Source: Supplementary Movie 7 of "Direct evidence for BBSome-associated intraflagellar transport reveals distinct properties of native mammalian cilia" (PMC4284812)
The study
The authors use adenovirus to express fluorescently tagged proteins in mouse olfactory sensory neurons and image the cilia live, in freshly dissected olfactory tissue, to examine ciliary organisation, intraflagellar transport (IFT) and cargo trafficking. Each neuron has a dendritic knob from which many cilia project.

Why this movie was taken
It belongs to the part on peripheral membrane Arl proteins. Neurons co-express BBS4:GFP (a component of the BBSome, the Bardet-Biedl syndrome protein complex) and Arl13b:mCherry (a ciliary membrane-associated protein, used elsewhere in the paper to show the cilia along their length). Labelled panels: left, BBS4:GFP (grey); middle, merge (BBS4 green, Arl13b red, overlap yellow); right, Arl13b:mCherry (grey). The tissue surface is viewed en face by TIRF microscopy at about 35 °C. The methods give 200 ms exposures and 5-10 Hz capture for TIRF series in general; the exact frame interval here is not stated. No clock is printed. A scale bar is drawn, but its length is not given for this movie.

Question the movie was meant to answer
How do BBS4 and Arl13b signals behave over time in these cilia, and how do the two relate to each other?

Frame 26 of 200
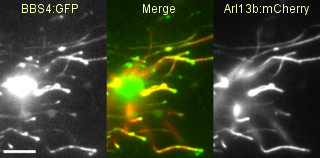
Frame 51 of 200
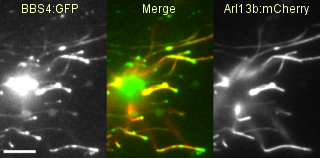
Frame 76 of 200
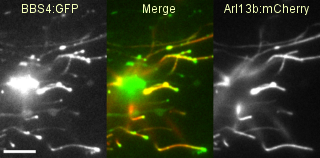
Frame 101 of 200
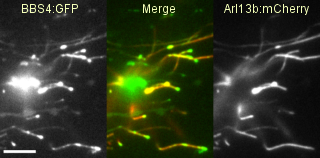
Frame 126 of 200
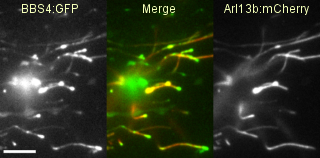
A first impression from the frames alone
Arl13b cargo is direction-biased: returning BBS4 trains carry far more Arl13b per BBS4 than outgoing ones. Frame-by-frame tracking in the notes shows that bright outward BBS4 particles (e.g. entering near frames 12, 77 and 167) have almost no Arl13b crest. Fainter inward particles (e.g. frames 99-126 and 182-197) have clear crests moving at their pace, with about eight times more Arl13b per unit BBS4. Spill-over between channels would predict the reverse, because outward particles are brighter. A minor train-borne Arl13b fraction fits known IFT/BBSome biology, but a strong retrograde bias does not follow from it. Inference: Arl13b may be picked up at the tip for removal, as BBSomes do for some cargoes in algae. Otherwise the inward trains may be repackaged so that BBS4 per train falls while Arl13b stays the same.

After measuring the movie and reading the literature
Arl13b rides mostly on inbound cilia trains
In one filmed mouse smell neuron, protein trains returning from the tips of most measured cilia carried the membrane protein Arl13b far more often (52 of 90) than brighter outgoing trains did (9 of 86), but one stretch of cilium did the opposite (7 of 7 outgoing).

Cilia are supplied and cleared by trains that run to the tip and back. The source paper found Arl13b on only some BBS4-marked trains in olfactory cilia and called it intermittent cargo. The first reader noticed that direction seems to decide which trains carry it. Cause is untested here: there is no tag swap, mutant, base marker or second dual-label neuron.

The observation holds. In the lowest long cilium BBS4 tracks run both ways while Arl13b tracks run almost only inward. Arl13b follows inward BBS4 closely (r 0.88, slope 0.37) and outward BBS4 weakly (r 0.26, slope 0.03). Under a strict time-shifted null, 10 of 16 inward and 0 of 11 outward trains carry it, although outward trains are over twice as bright in BBS4. Spill-over and bleaching predict other patterns; injected outward cargo was recovered; IFT88 with BBS4 in Movie 5 showed no bias (2 of 2 cilia). Repackaging alone fails, since Arl13b per train is itself about sevenfold higher inward.

Across ten segments of this one neuron, 52 of 101 inward and 16 of 93 outward trains were positive. Five of ten segments are individually biased inward (one only after re-reading its polarity), four are not significant, and one, F1, is opposite: 7 of 7 trains leaving the knob side, into a bright bead, carried Arl13b. Without F1 the counts are 52 of 90 and 9 of 86. So the bias is common in this neuron, not a rule. Either cilia differ in state or F1's polarity is misread. Movie 6 has one cilium with mostly one-way Arl13b tracks, inward only if its blurred end is the base.

In the lowest cilium, Arl13b per BBS4 is already high far out on inward trains and rises toward the knob. This suggests loading near the tip plus pick-up on the way. That is inference; the tip pool cannot be read, and depth may contribute. Removal as purpose is untested.

The paper plots the effect without saying it: in Fig 6g double-labelled arrows sit on descending tracks and the BBS4-only arrow on ascending ones, retrograde and anterograde if the tip-up convention applies. Fig 6e seems to show the opposite direction. The text says bidirectional, with no split. The nearest known case is phospholipase D in Chlamydomonas; worm ARL-13 moves both ways. Ten searches found no report of a direction bias for Arl13b.

The decisive test is re-scoring the authors' 340 particles by direction, then tag-swapped and BBSome-deficient neurons.

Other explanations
1. Green spill-over: predicts more Arl13b on the brighter outward trains; the reverse is seen (2%).

2. Channel lag, speed or filter bias: lag 0, similar speeds, injection recovered, IFT88 control unbiased (2%).

3. Bleaching: should weaken inward, longer exposed protein; bias lasts all movie (3%).

4. Repackaging only (same Arl13b, less BBS4 per train): BBS4 per inward train is 2.3 fold lower, but Arl13b is itself about 7 fold higher in A. Can be part of the ratio, not all.

5. Polarity misread throughout: knob geometry and the paper's bright BBS4/IFT tips (Figs 3, 5) argue against it (5%).

6. Direction of loading depends on the cilium's state: F1 (7/7 outward into a bright bead, r 0.87, slope 0.46) supports it, and Fig 6e may be a second case. Not excluded (35%). F1's ends are unresolved, so reversed polarity is also possible there.

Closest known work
Nearest opened: PMC7963478 (passages). Chlamydomonas phospholipase D enters mostly by diffusion and leaves on retrograde IFT with the BBSome, loaded at the tip with BBS3. Same: retrograde-selective, BBSome-linked loading of a membrane-associated protein. Differs: protein, organism, a mutant-tested mechanism.

PMC3854969 (opened): worm ARL-13 moves both ways in larval cilia (anterograde 0.65 um/s, n=16); not scored per train by direction.

PMC4284812 (source, opened in passages): same data, not split by direction.

Abstracts only: PMC5874067, PMC6777367 (GPCR export), PMC6848114 (ARL13B called a retrograde transport regulator).

Left as new: that Arl13b, in one mammalian neuron, is strongly skewed to inward BBS4 trains in most measured cilia, with an opposite exception.

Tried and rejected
Results against or weakening the reading: F1 opposite (7/7 outward); Fig 6e apparently anterograde; E opposite as first traced, agreeing only after its faded end is taken as base, and even then 6/9 outward trains pass the loose cut, 2/10 the strict cut; H 4/10 outward positive; J, L, F2 not significant; inward positives fall from 19/19 to 10/16 in A under the strict cut; small but real outward correlation in A.

Discarded: upper-field registration (residual drift); segment I (24-30% saturated); whole-F statistics (mixed F1 and F2). F1 bead partly clipped, so accumulation untestable. Movie 8 uninformative. My first wording, "almost all" returning trains, was too strong and is withdrawn.

